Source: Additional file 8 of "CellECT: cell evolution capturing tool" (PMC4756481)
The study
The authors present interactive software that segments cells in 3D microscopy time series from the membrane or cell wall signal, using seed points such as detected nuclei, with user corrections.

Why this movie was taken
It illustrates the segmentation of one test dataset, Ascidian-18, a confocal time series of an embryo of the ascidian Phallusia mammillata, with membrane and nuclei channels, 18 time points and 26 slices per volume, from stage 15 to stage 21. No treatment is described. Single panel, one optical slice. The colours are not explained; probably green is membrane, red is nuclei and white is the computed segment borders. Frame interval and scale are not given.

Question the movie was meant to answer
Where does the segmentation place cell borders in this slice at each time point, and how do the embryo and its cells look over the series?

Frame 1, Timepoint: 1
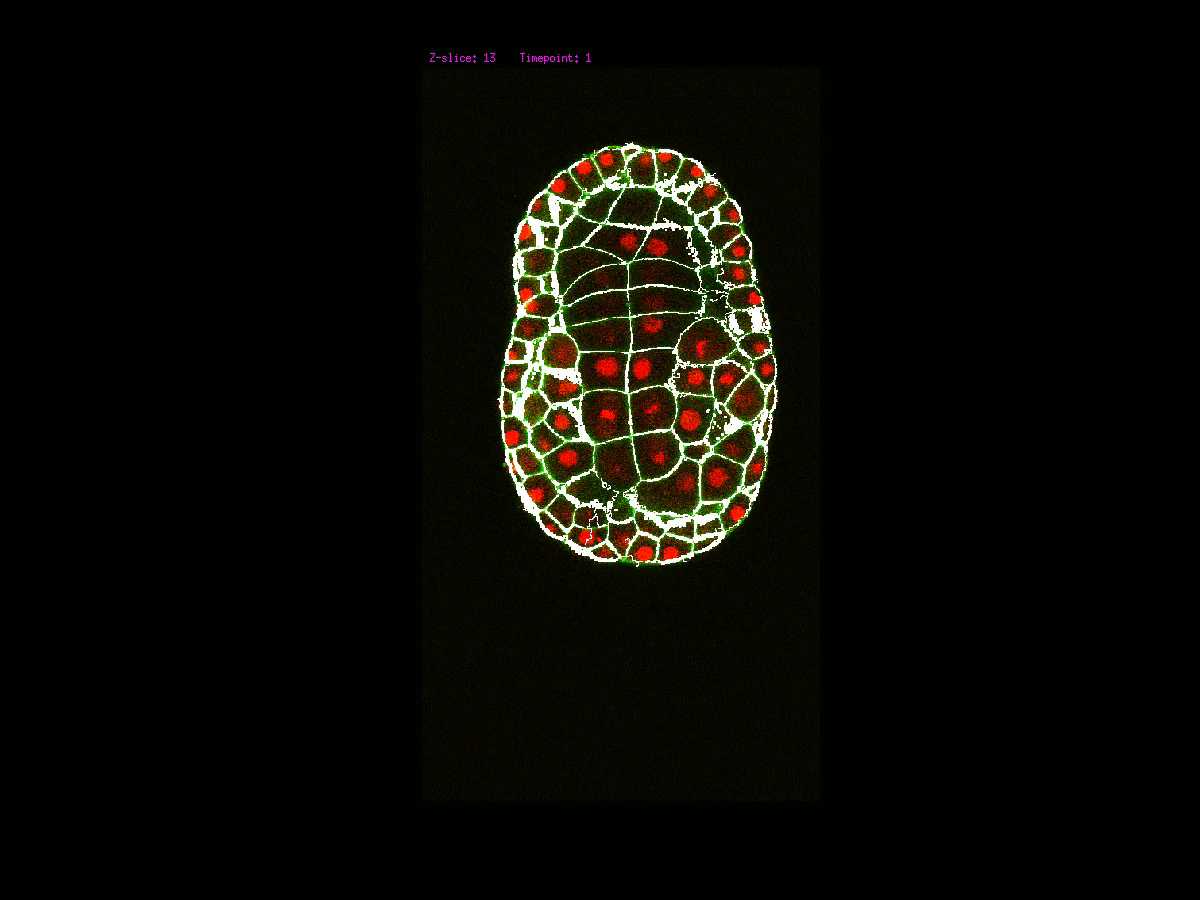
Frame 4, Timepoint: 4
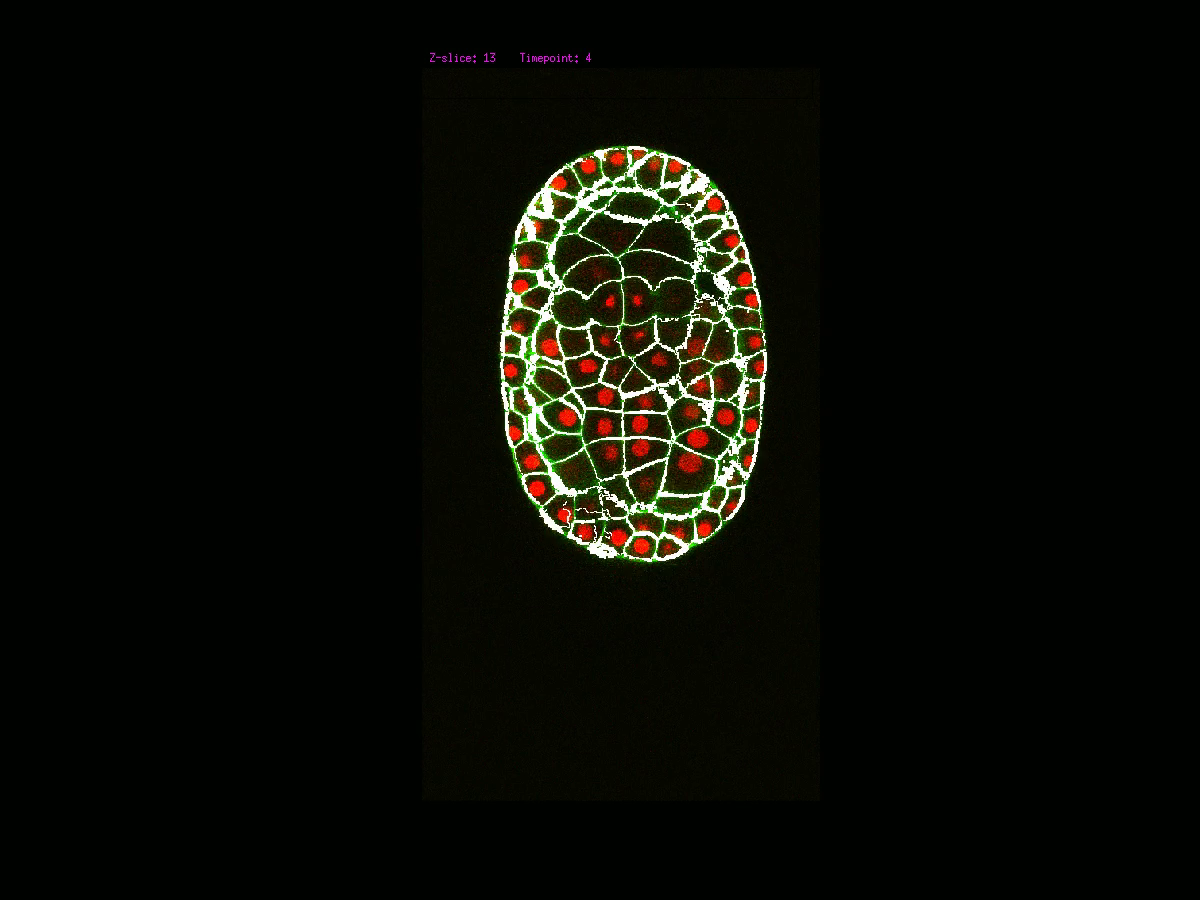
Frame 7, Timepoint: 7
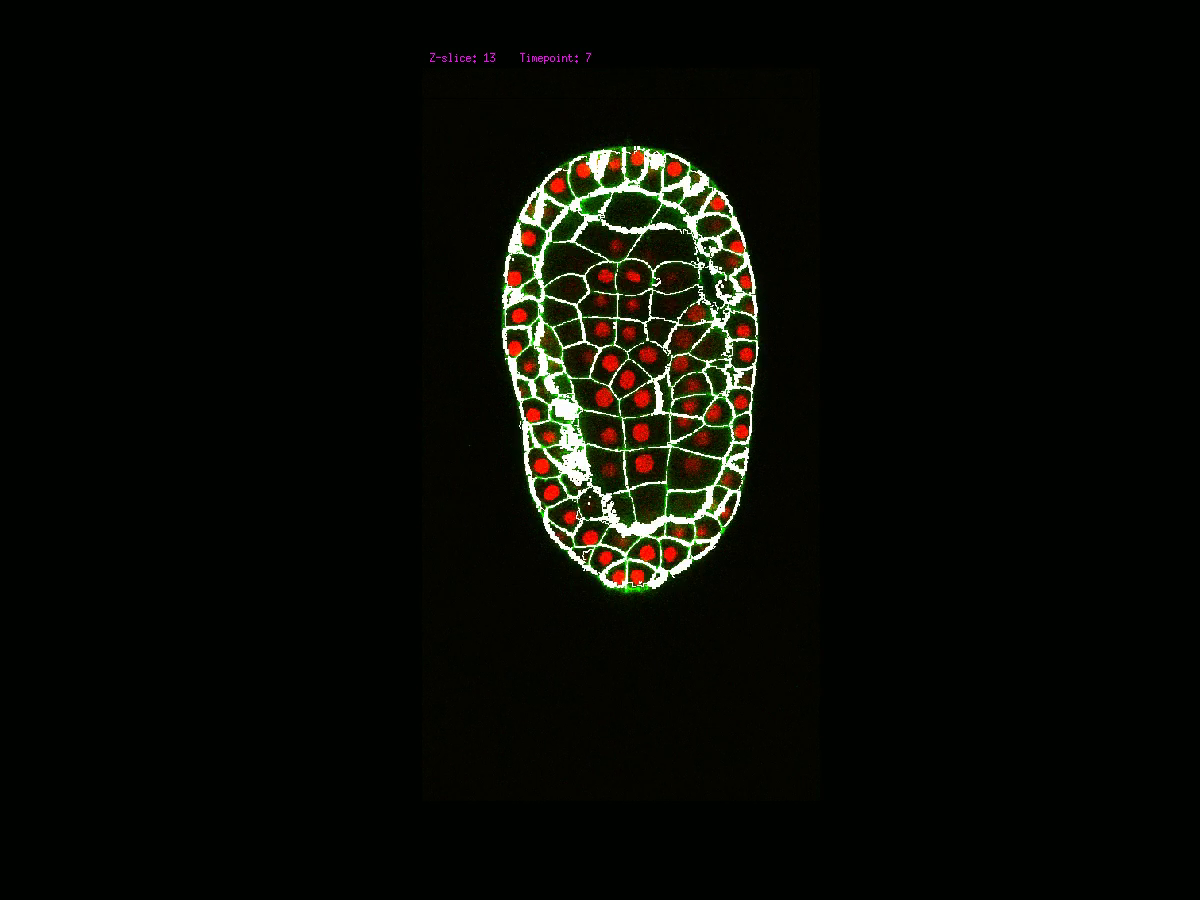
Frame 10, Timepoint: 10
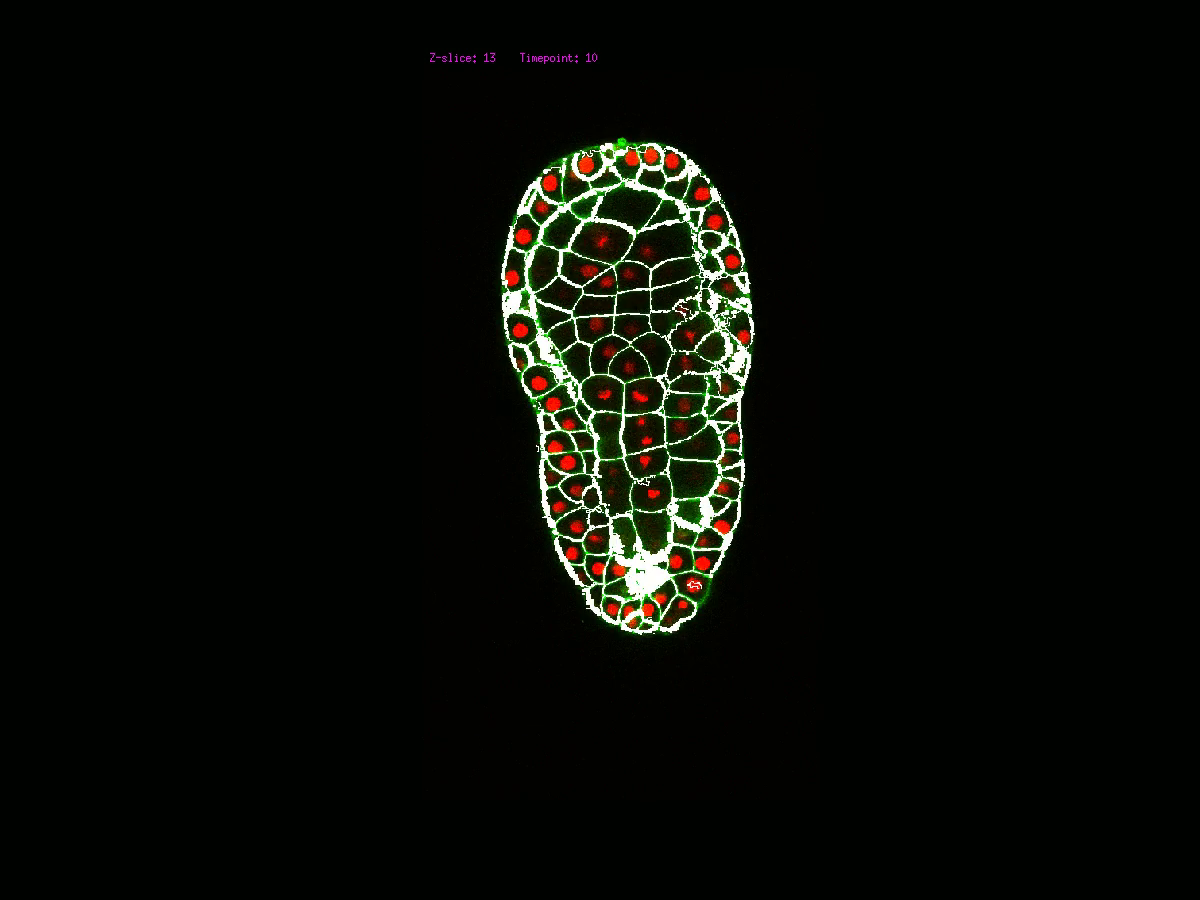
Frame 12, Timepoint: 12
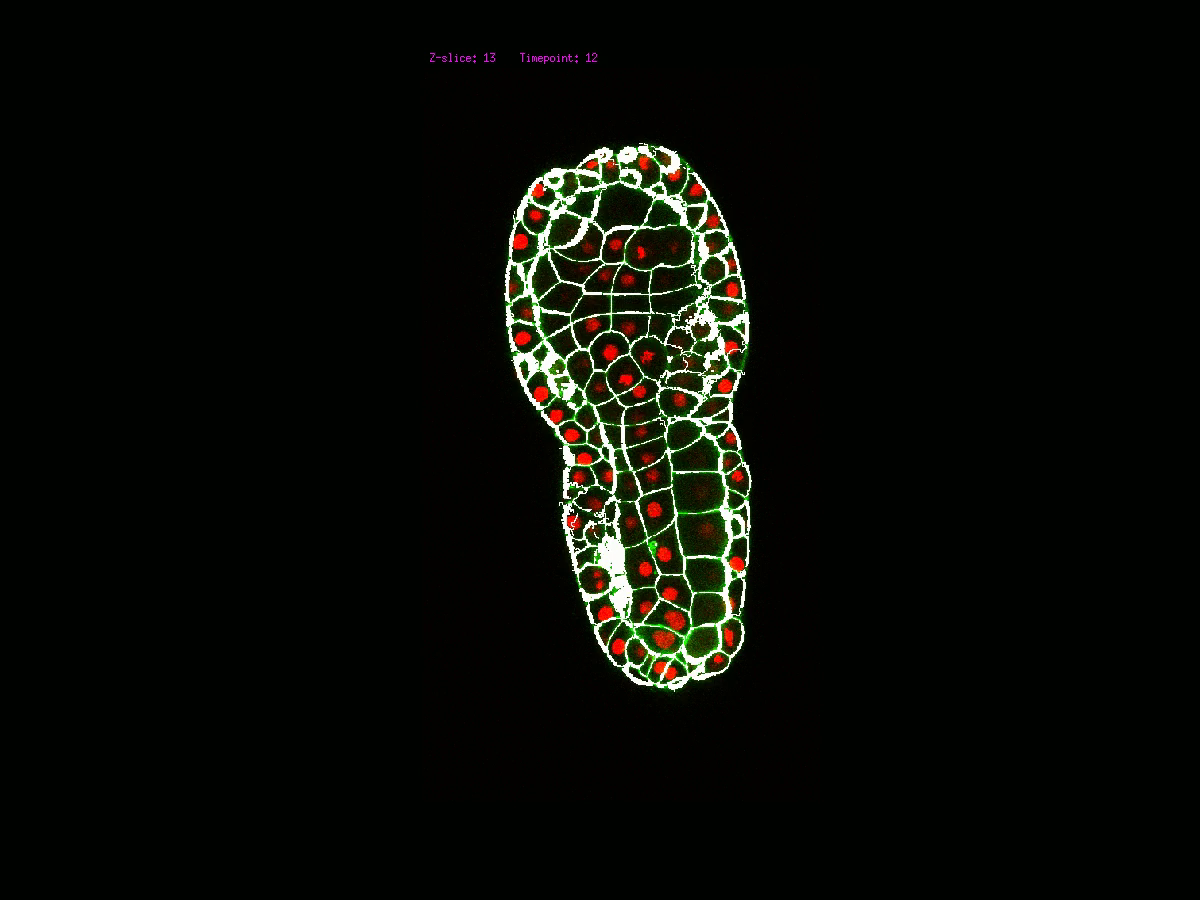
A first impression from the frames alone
Rear-to-front mitotic order recurs in successive rounds. Condensed chromatin, pinching and new borders advance row by row toward the head in frames 1-12. The same order recurs in the tail midline (frames 9-10) and the rear trunk (frames 16-18). The rear starts another round while the front is still finishing the first. A recurring order suggests an inherited cell-cycle phase gradient or a persistent positional cue, not a one-off delay. Tissue identity and cause are inferred. Ascidian lineages are known to have lineage-specific cycle timing, so part of this may be lineage clocks.

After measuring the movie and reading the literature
Sea squirt midline cells divide rear rows first
In one sea squirt embryo, seven rows of paired midline cells (probably future gut) divided roughly in order from tail to head, the rear rows divided a second time in the same direction, and the delay between rear and more forward rows was larger the second time.

The cause is untested: there is one embryo, no lineage names, no perturbation, and only one slice between the first and last time points. What can be seen is the order of divisions.

Paired rows of large midline cells divide from the tail end towards the head. On the overlay-free copy of the slice, rear rows came first in 5 of 6 adjacent pairs in round 1, with one tie and no reversal, and in 5 of 5 pairs in round 2. Only 3 pairs in each round differ by a full frame or more. The two rear rows are in mitosis in frame 1, the third to sixth divide between frames 2 and 6, and the seventh in frames 10-12. The tail rows divide again in frames 9-10, the third row's descendants in frames 12-13, and one tracked fourth-row daughter in frame 17. So the rear begins round 2 before the seventh row finishes round 1.

There are exceptions. Third-row descendants are not strictly ordered, the rearmost tail cell could not be scored, and two lateral internal cells of unknown tissue do not follow the row order. Stages were called by eye, not blind; compact nuclei in mitotic calls (median 72.5 against 164 px) support them only in part. A moving plane is unlikely to create the main order, since undivided parents are visible and the time point 1 stack shows the same pattern in depth.

The first reader's idea of an inherited phase needs changing. The lag between first and fourth rows grows from 1.75 to 7.5 frames, and this growth survived all 20,000 draws with timing errors up to one frame. The interval between divisions is longer in rows three and four than in row two; the smaller rise from row one to two is within error, and row five has only a lower bound. Equal cycles with a fixed offset do not predict this. Unequal cycle length does.

I infer lineage timing as the likeliest source. Published Phallusia tracing places B7.2 descendants in the tail strand, B7.1 in ventral trunk and A6.1 in the anterolateral gut, so lineage and position nearly coincide here, and a positional cue remains possible.

The source paper's figures and plots that I viewed show averages and segmentation, not division order. Lineage-specific cycle lengths are known in ascidian muscle. The nearest paper is the Phallusia lineage tree, which may hold these times. What may be new is the explicit two-round order and its larger second lag. Comparing with that tree is the next step.

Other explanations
1. Inherited phase offset with equal cycle lengths (first reader's leading idea): needs constant lag; R1-R4 lag grew in 20,000 of 20,000 jittered draws. About 5% as sole cause.
2. Persistent extrinsic rear-to-front cue independent of lineage: also predicts graded cycles; the needed test (named lineage or local perturbation) cannot be run here. About 15%.
3. Plane shifting between layers: undivided parents of R3-R7 are visible before division; at time point 1, slices 8-16 show rear rows mitotic and front rows interphase. Needed test, full volumes at frames 2-17, is not available. About 5% for the main order; late tail and front less secure.
4. Segmentation artefact: chromatin and pinching are visible without the overlay. Under 1%.
5. Observer bias in stage and row assignment: calls not blind; the area check is partly circular. About 5% that it creates the order; more likely to affect sub-frame differences.
Separate from cause: about 10% that the cells are not all endoderm.

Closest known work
Nearest: PMC4690324 (opened in passages). Same species, tissue and overlapping stages: Phallusia lineage tree with endodermal cells traced from blastula to early tadpole. It gives fates of A6.1, B7.1, B7.2; passages read do not state rear-to-front division order or growing lag, but its tree and additional files were not viewable here and may contain the times. LEFT AS NEW, at most: explicit row order over two rounds and the larger second-round lag.
PMC3946487 (opened in passages): lineage-specific cycle lengths in two Halocynthia muscle lineages; same kind of mechanism, different tissue and species.
PMC5319837 (opened in passages): Phallusia cycle asynchrony between ectoderm and endomesoderm, early stages; different axis.
PMC8718802 (opened in passages): Ascidiella staging anatomy; no endodermal mitotic order in passages.
PMC12752508 (abstract only): posterior-to-anterior transcription wave in Ciona neural tube; different tissue.
PMC7082557 not available. From memory, unchecked: patterned epidermal mitosis in Ciona and a 2020 Phallusia digital lineage that could contain these times.

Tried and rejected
Automatic nucleus detection: failed to separate mitoses; replaced by hand calls plus an area check. Equal-cycle inherited phase: rejected as sole cause by the lag comparison and jitter test. Plane shift: rejected for the main order, but volumes between time points 1 and 18 are not available. A smooth rise of interval in every row: withdrawn, since R1<R2 is within timing error. R5 interval of about 14: corrected to at least 14. Separate tail and rear-trunk repeats: better read as one second round, frames 9-18. Front cell at frame 16: divides, but not counted. Time point 18 stack as support: withdrawn, not scored. Ten literature searches found no paper stating this order.

